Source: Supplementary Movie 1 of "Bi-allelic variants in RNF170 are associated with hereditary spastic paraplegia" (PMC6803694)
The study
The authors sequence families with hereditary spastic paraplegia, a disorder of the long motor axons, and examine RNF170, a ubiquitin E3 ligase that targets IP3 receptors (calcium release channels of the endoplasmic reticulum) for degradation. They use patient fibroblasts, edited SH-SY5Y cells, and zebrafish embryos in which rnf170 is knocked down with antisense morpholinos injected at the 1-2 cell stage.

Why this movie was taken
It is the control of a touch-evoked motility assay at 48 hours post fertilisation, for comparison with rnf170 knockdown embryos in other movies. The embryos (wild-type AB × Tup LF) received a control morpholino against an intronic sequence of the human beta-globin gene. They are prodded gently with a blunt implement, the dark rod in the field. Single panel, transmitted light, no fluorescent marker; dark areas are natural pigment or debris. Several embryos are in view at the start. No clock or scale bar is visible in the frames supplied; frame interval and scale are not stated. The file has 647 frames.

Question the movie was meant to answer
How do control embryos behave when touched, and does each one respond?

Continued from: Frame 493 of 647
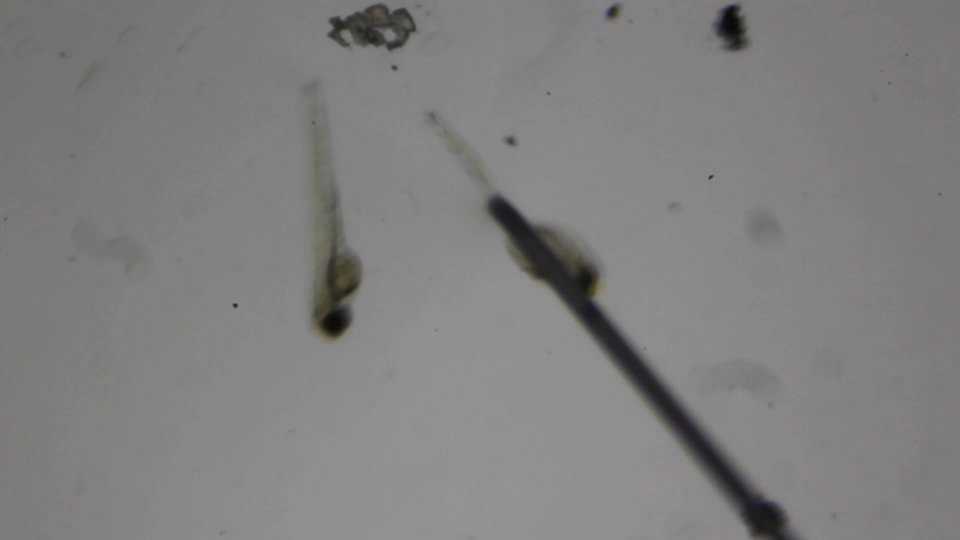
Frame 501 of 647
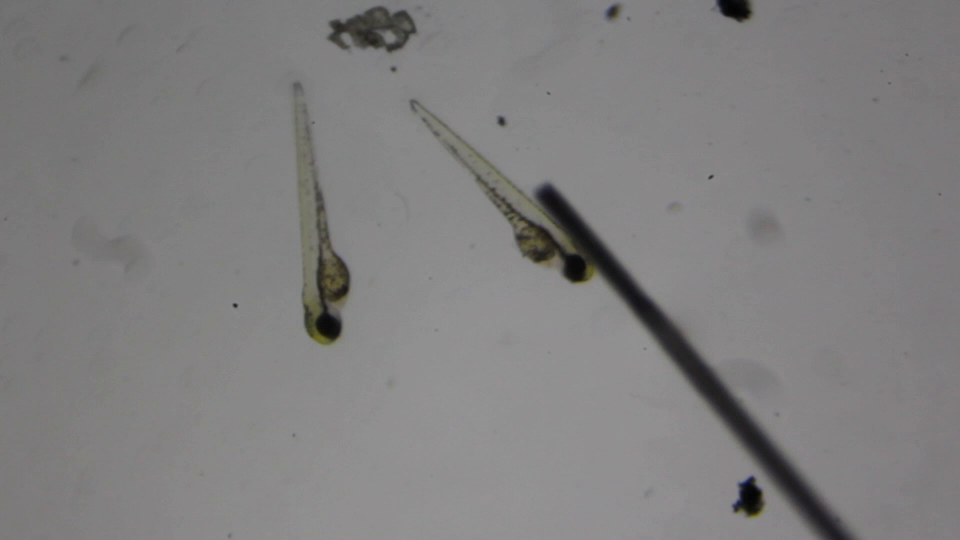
The second embryo stays at rest under the rod, although its head and anterior trunk appear at frames 495 to 497 as a dark arc on the dorsal side of the shaft. This is probably not a movement. The arc curves around the shaft, with a matching distorted piece of yolk on the other side, while the tail stays sharp and straight, which is how water drawn up around the rod would refract the image. The posture would also be odd for a reflex, because an embryo lying on its side makes its left-right bends mainly toward or away from the viewer, not toward its back. The reflex therefore has no visible onset here.

By frame 501 the rod has moved to the dorsal side, and the embryo is clear of the distortion, straight on its side, with its tail tip close to where it was. Contact may have been absent or too gentle for the trigeminal or Rohon-Beard endings, so this is not yet a failed response.

The first embryo rolls back-up, then onto its side again, with a straight trunk, which favours passive rocking in stirred water over a muscle-driven righting response.

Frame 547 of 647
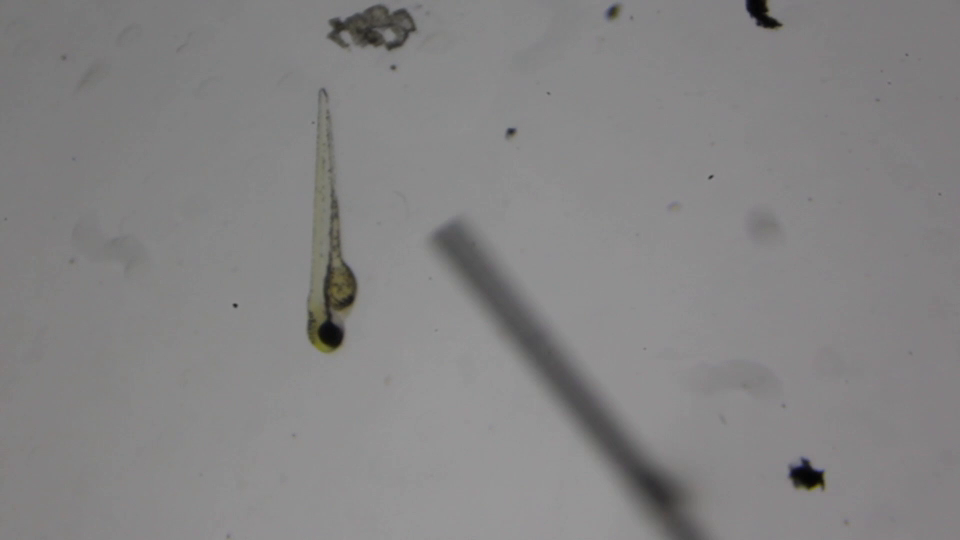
The second control embryo finally escapes, so its arc from skin to muscle does sustain a swim. From frames 509 to 524 the rod works along its ventral side near the yolk, and the straight body swings dorsally about its tail tip, as if pushed rather than bending itself. From about frame 529 the rod crosses the head and anterior trunk, and the embryo is still straight at frame 535. Frame 537 catches the reflex: the resting outline is overlaid by faint ones in which the head and the tail have both swung to the ventral side, a deep bend of the whole body. By frame 539 the embryo is a pale streak with a fanned tail at the field edge, roughly where its head had pointed, probably as left and right myotomes alternate. Nearby debris barely moves, which favours self-propulsion.

A body-wide bend followed at once by departure fits one-sided myotome contraction and then swimming. Trigeminal or anterior Rohon-Beard endings probably triggered it, since the rod lay there, but the moment of contact is unresolved.

The first embryo rocks between back-up and side-lying but stays straight and in place. Its neighbour's departure did not recruit its swimming circuit, and it remains untested.

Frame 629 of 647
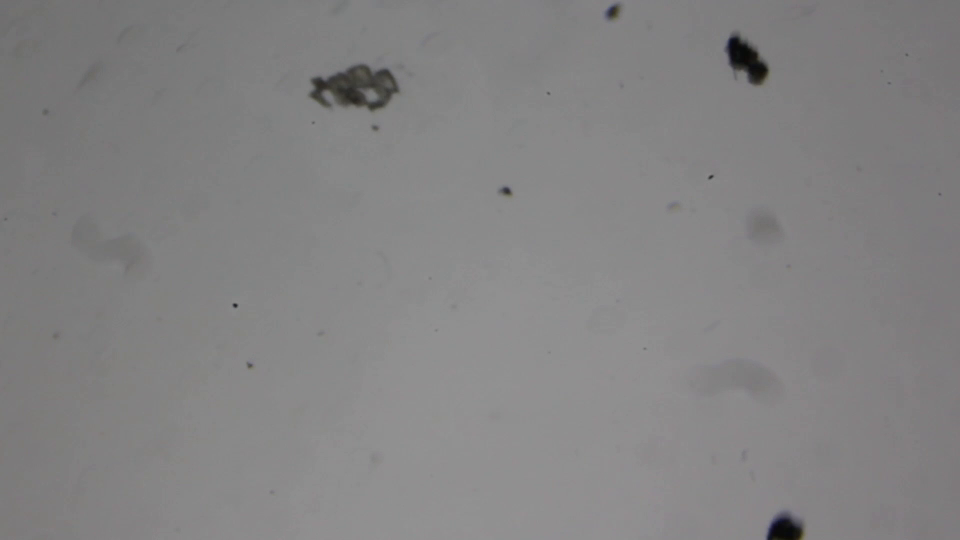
The last embryo's touch circuit fires and carries it out of view, completing the fifth test. The rod first overlaps its head from about frame 551 to 555 without a response, so it was probably above the skin. By frame 559 the tip meets its ventral side where the yolk narrows into its extension. Through frame 577 the straight body tilts with its head away from the rod, more like a push than a myotome bend. At frame 579 its resting outline is overlaid by fainter ones with head and tail swung toward the dorsal side, away from the rod, and by frame 581 it has gone. That is probably the first strong bend and start of swimming, driven by motor axons after Rohon-Beard endings were pressed, since nearby debris has barely moved. Latency remains unresolved because the moment of effective contact is not marked.

This embryo had stayed straight through drifting, rocking and its neighbour's departure, so touch is the likeliest trigger. It does not return by frame 629; the later shared shift of debris is probably dish movement.

Every control embryo followed through a test eventually left, although some only after prolonged or repeated rod overlap. That supports an intact skin-to-muscle arc, but jostled partners and possible reuse across cuts prevent a firm count of responders.

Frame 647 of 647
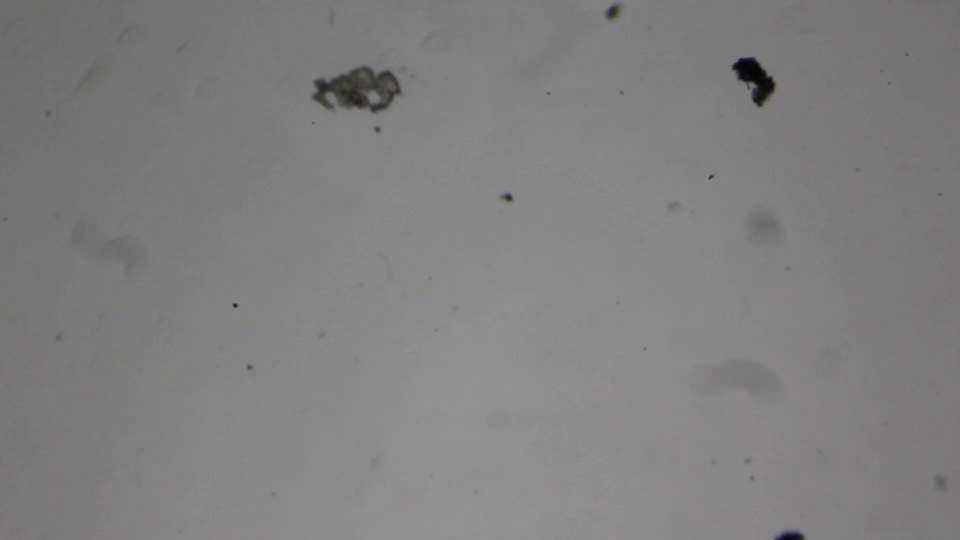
No control embryo comes back before the movie ends, so there is no further behaviour to score. The dark clump that bobs in and out at the lower edge is ragged when fully in view at frame 641, with no trunk, yolk or tail, so it is debris and not a returning head. Loose particles rock back and forth by unequal amounts while other specks stay put, so residual sloshing probably moves them. That is the same kind of passive motion that earlier carried resting embryos without bending them.

The empty field shows that the last embryo swam beyond view, but not how far or for how long, since its motor circuit may have fallen silent just outside the frame. For comparison with rnf170 knockdown, the usable baseline is therefore whether a prodded control leaves the field, which each one followed did. Latency, swim speed and subtle weakness of motor axons or muscle cannot be judged here.

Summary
A touch on the skin of a two-day zebrafish excites trigeminal or Rohon-Beard endings. From other work, hindbrain and spinal interneurons relay this to motor axons, which bend the trunk with one side's myotomes and then alternate sides to swim. Here, control embryos lay straight and quiet between touches, even when drifting water or dish movement carried them. Escapes took them out of view in five tests. A pair left between frames 37 and 41, although only one was evidently touched. An overlapping pair left between frames 177 and 181, one already in S-shaped swimming at frame 179. After apparent cuts, single embryos left at frames 335–339 and 453–459. In the last test one embryo folded into a deep bend at frame 537 and was leaving by 539, and its neighbour bent away from the rod at frame 579 and was gone by 581. None returned within its sequence, so the circuit probably sustained rhythmic swimming beyond one twitch.

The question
The movie answers this partly. Control embryos swim away fast when prodded: all eight departures followed rod contact or close approach, and each embryo went from straight and in place to displaced or deeply bent between two successive pictures. Every embryo followed through a test eventually left, and none was a clear non-responder. The single-embryo tests and the last departure are the cleanest. Whether each one responded to its own touch is less certain, because a partner may have been jostled in the first two pairs and contact was often only overlap in projection. The embryo at the upper edge in frame 1 left view untested, and cuts allow reuse of animals. With no clock or scale given, latency and speed cannot be scored. The knockdown comparison is not in this movie.

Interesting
First, embryos near the rod sometimes look bent when they are not. Two lower embryos seem to bow at frame 51, and a head and trunk seem to arch at frames 495–497, yet they are straight again soon after without having swum. A rigid clump of debris is drawn out into the same arcs beside the rod (frames 513 and 545), so water drawn up around the rod probably refracts the image. Confidence is high. A brief bend beside the rod should not be scored as a response in controls or knockdowns; filming through a flat cover or from below would remove the doubt.

Second, some embryos stayed straight through long rod overlap before leaving within a frame or two. Slow pressure may stay below the Rohon-Beard threshold, or the rod may simply have been above the skin. I favour the latter, with moderate confidence. A side view and calibrated force at fixed body sites would test it.

Third, resting embryos did not swim when water carried them, and one stayed put as its neighbour left (frames 535–539), yet both of the first pair fled. Direct knocks may recruit the circuit better than gentle flow at this age, although sharp puffs of fluid near the head are used to evoke escapes at two days (PMC7168183). Confidence is low to moderate. Controlled water pulses against touch, with and without lateral-line ablation, would test this.

